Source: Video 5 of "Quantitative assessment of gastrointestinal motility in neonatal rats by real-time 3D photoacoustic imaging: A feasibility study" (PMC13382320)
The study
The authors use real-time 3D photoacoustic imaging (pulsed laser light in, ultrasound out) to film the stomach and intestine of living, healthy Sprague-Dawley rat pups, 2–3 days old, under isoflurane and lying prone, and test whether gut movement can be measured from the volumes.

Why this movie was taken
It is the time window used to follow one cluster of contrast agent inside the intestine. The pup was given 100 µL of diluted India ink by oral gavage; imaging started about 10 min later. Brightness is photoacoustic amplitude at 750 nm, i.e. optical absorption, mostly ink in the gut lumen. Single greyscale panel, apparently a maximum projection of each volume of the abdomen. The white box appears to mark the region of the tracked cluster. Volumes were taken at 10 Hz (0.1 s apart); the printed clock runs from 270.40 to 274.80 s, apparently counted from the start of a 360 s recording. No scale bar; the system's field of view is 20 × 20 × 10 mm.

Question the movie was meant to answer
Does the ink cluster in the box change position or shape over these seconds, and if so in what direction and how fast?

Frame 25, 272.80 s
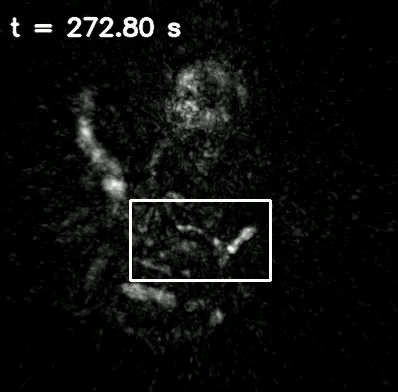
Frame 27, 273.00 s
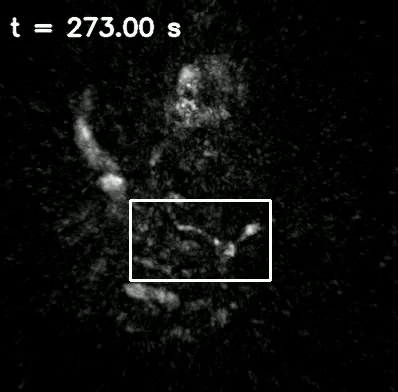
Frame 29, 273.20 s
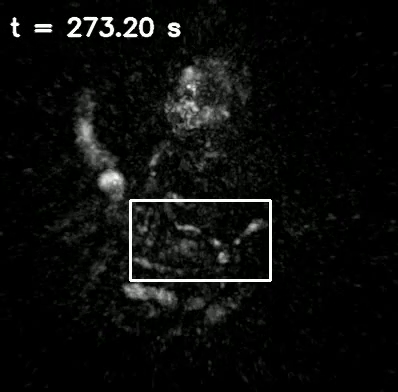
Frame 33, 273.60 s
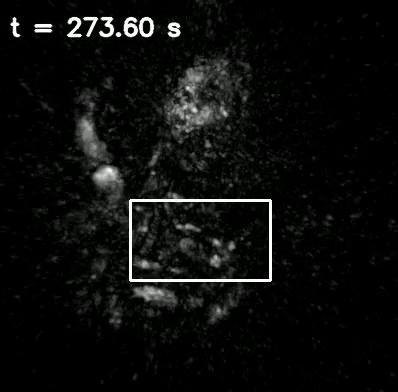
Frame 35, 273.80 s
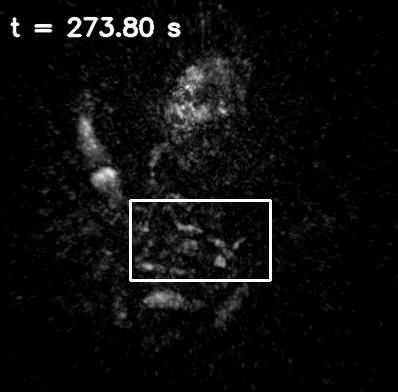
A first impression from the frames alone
One ink patch narrows, splits and sends its parts in opposite directions. The patch thins in the middle at about 272.8 s, is nearly cut by 273.0 s, and its halves part by 273.2 s. The inner bead then runs inward along a curve, while a small remnant ends close to the patch's starting place, and the nearby streak hardly moves. A breath moves neighbouring loops one way and back, so it does not readily explain divergence. Segmentation (circular muscle pinching the lumen) is known to send contents both ways, and seeing this in one ink cluster in an anaesthetised 2–3-day pup would be notable. However, the outer half vanishes by 273.4 s and a spindle reappears later, so the remnant may not be the same ink. A loop bending in depth could imitate the split. The muscle cause is inference.

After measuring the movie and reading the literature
Gut ink column pinched apart, pieces pushed oppositely
In one event in one anaesthetised newborn rat, a millimetre-scale column of ink in the intestine thins in the middle within about half a second and its pieces move apart in opposite directions, as expected if gut muscle pinches to mix food, although the muscle itself was not imaged.

What cannot be tested comes first. The gut wall, the depth of each ink piece and muscle activity are absent from these projections, so the cause stays inferred. The evidence is one time-resolved event in one animal.

The small intestine mixes its contents by pinching: a ring of muscle closes, and what lay beneath is squeezed both ways. Is one ink cluster in a 2-3-day rat pup seen doing this?

The event is in the pixels. From 272.1 s the ink is one bright column; by 272.9 s it has a waist, by 273.0 s it is two comparable lobes. Space against time draws an X, ink leaving one site both ways. The lobes separate from 1.5 to 2.7 mm in 0.3 s (computed). The waist narrows from about 0.3 to 0.17 mm. Fading the same column artificially leaves it at 0.24-0.33 mm, so dimming alone does not explain this. Meanwhile the outer lobe widens and its signal rises 18%. A loop dipping in depth would be expected to do neither.

Several results go against a simple squeeze. Total projected signal is lost from both pieces, and the outer lobe fades out by 273.4 s, thinning as it goes. The image twitches with each breath, every 0.9 s, and the split overlaps one twitch; of three twitches that met an intact column, one cut it. Refilling began before that twitch and neighbours moved 0.15 mm or less, so breathing may time the cut but hardly explains opposite motion. The streak used by the first reader lies shallower in Fig. 8 and is a weak control.

One part of the first account is wrong. The spindle ending near the start is not the outer half but a third bead, left at the waist, that drifts inward and then outward.

In the full recording, about 11 episodes of two-piece ink occur in this lumen, but none besides this one is sampled finely enough to show cutting. The ink-free movie gives none in 600 frames, though the loop may differ.

The paper reports the kind of event, for another cluster (Fig. 9). For this cluster it plots only a centroid, under a rule that follows the leading fragment. Segmentation is classical and was imaged in anaesthetised mice. This is a well-resolved single example of a known behaviour, with a caution: leading-piece tracking leaves out ink that moves backward.

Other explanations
1. Middle of the loop dips in depth or bends (about 12%). For: depth changes by about 1 mm along the authors' track (Fig. 8), signal is lost and the outer half vanishes. Against: dimming alone does not narrow the neck, nor fill the outer lobe or drive pieces apart in the image plane. Not excludable without volumes.

2. Breathing as sole cause (about 8%; plausible as trigger). For: motion bursts come every 9 frames (peaks 9, 18, 27, 36, 45); the split overlaps the burst at 26-29; the inward jump at 17-18 and the reversal of the middle bead at 34-36 also coincide with bursts. Only three bursts hit an intact column (9, 18, 27) and one of these three cut it, so breathing cannot be dismissed by counting. Against: the outer lobe starts brightening at frames 24-25, before the burst, and adjacent pieces move oppositely. The streak is a weak control, because Fig. 8 colours it about 1-1.5 mm deep against about 3-4 mm for the cluster.

3. Two boluses overlapping in projection, or passive draining to a thin thread (about 10%). For: S3 shows boluses following each other here, and ink thins when it fades elsewhere. Against: one continuous bright column for at least 0.7 s before the cut, and backward filling.

4. Noise, splicing or saturation (<1%): checks.

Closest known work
Nearest opened: PMC13382320 (source). Same animal and recording, same reading (segmental splitting of an ink cluster) for another cluster in Fig. 9. Left as new: the split of the tracked Fig. 8 cluster, at 0.1 s, with neck width, a dim-only control, and opposite-going pieces.

PMC7966380 (passages read): trans-illumination imaging of mice with a gavaged absorber shows peristalsis and classic Cannon-type segmentation, also under anaesthesia at lower frequency. Differs: mice, no neonatal rat, no photoacoustics.

PMC3989585 (passages read): segmentation described by Cannon in 1902 from X-ray observations; stationary or very short-distance contractions that mix. Same class of event.

PMC11666804 (passages read): 2D ultrasound/photoacoustic cine with ICG in 2- and 4-day rat pups, motility as a deformation index. Same age and species; no splitting in the passages read.

PMC3088688 (abstract only, not opened): guinea-pig jejunum segmentation as rhythmic local non-propagating constrictions in vitro.

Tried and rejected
Noise, splicing, saturation, fixed shadow. Dimming without narrowing: surrogate rejects it. Breathing bulk shift by tracking streak and lower loop: not supported, but breath as trigger remains. Late remnant as the outer half: rejected, it traces to a third bead. First S3 count of 37 detections was contaminated by the static streak bead; 13 remain clear of it. Ink conservation test came out against. Not runnable: depth, wall motion, rhythm at 0.6 s sampling, drug block. Searches found no other neonatal-rat ink-cluster splitting report.

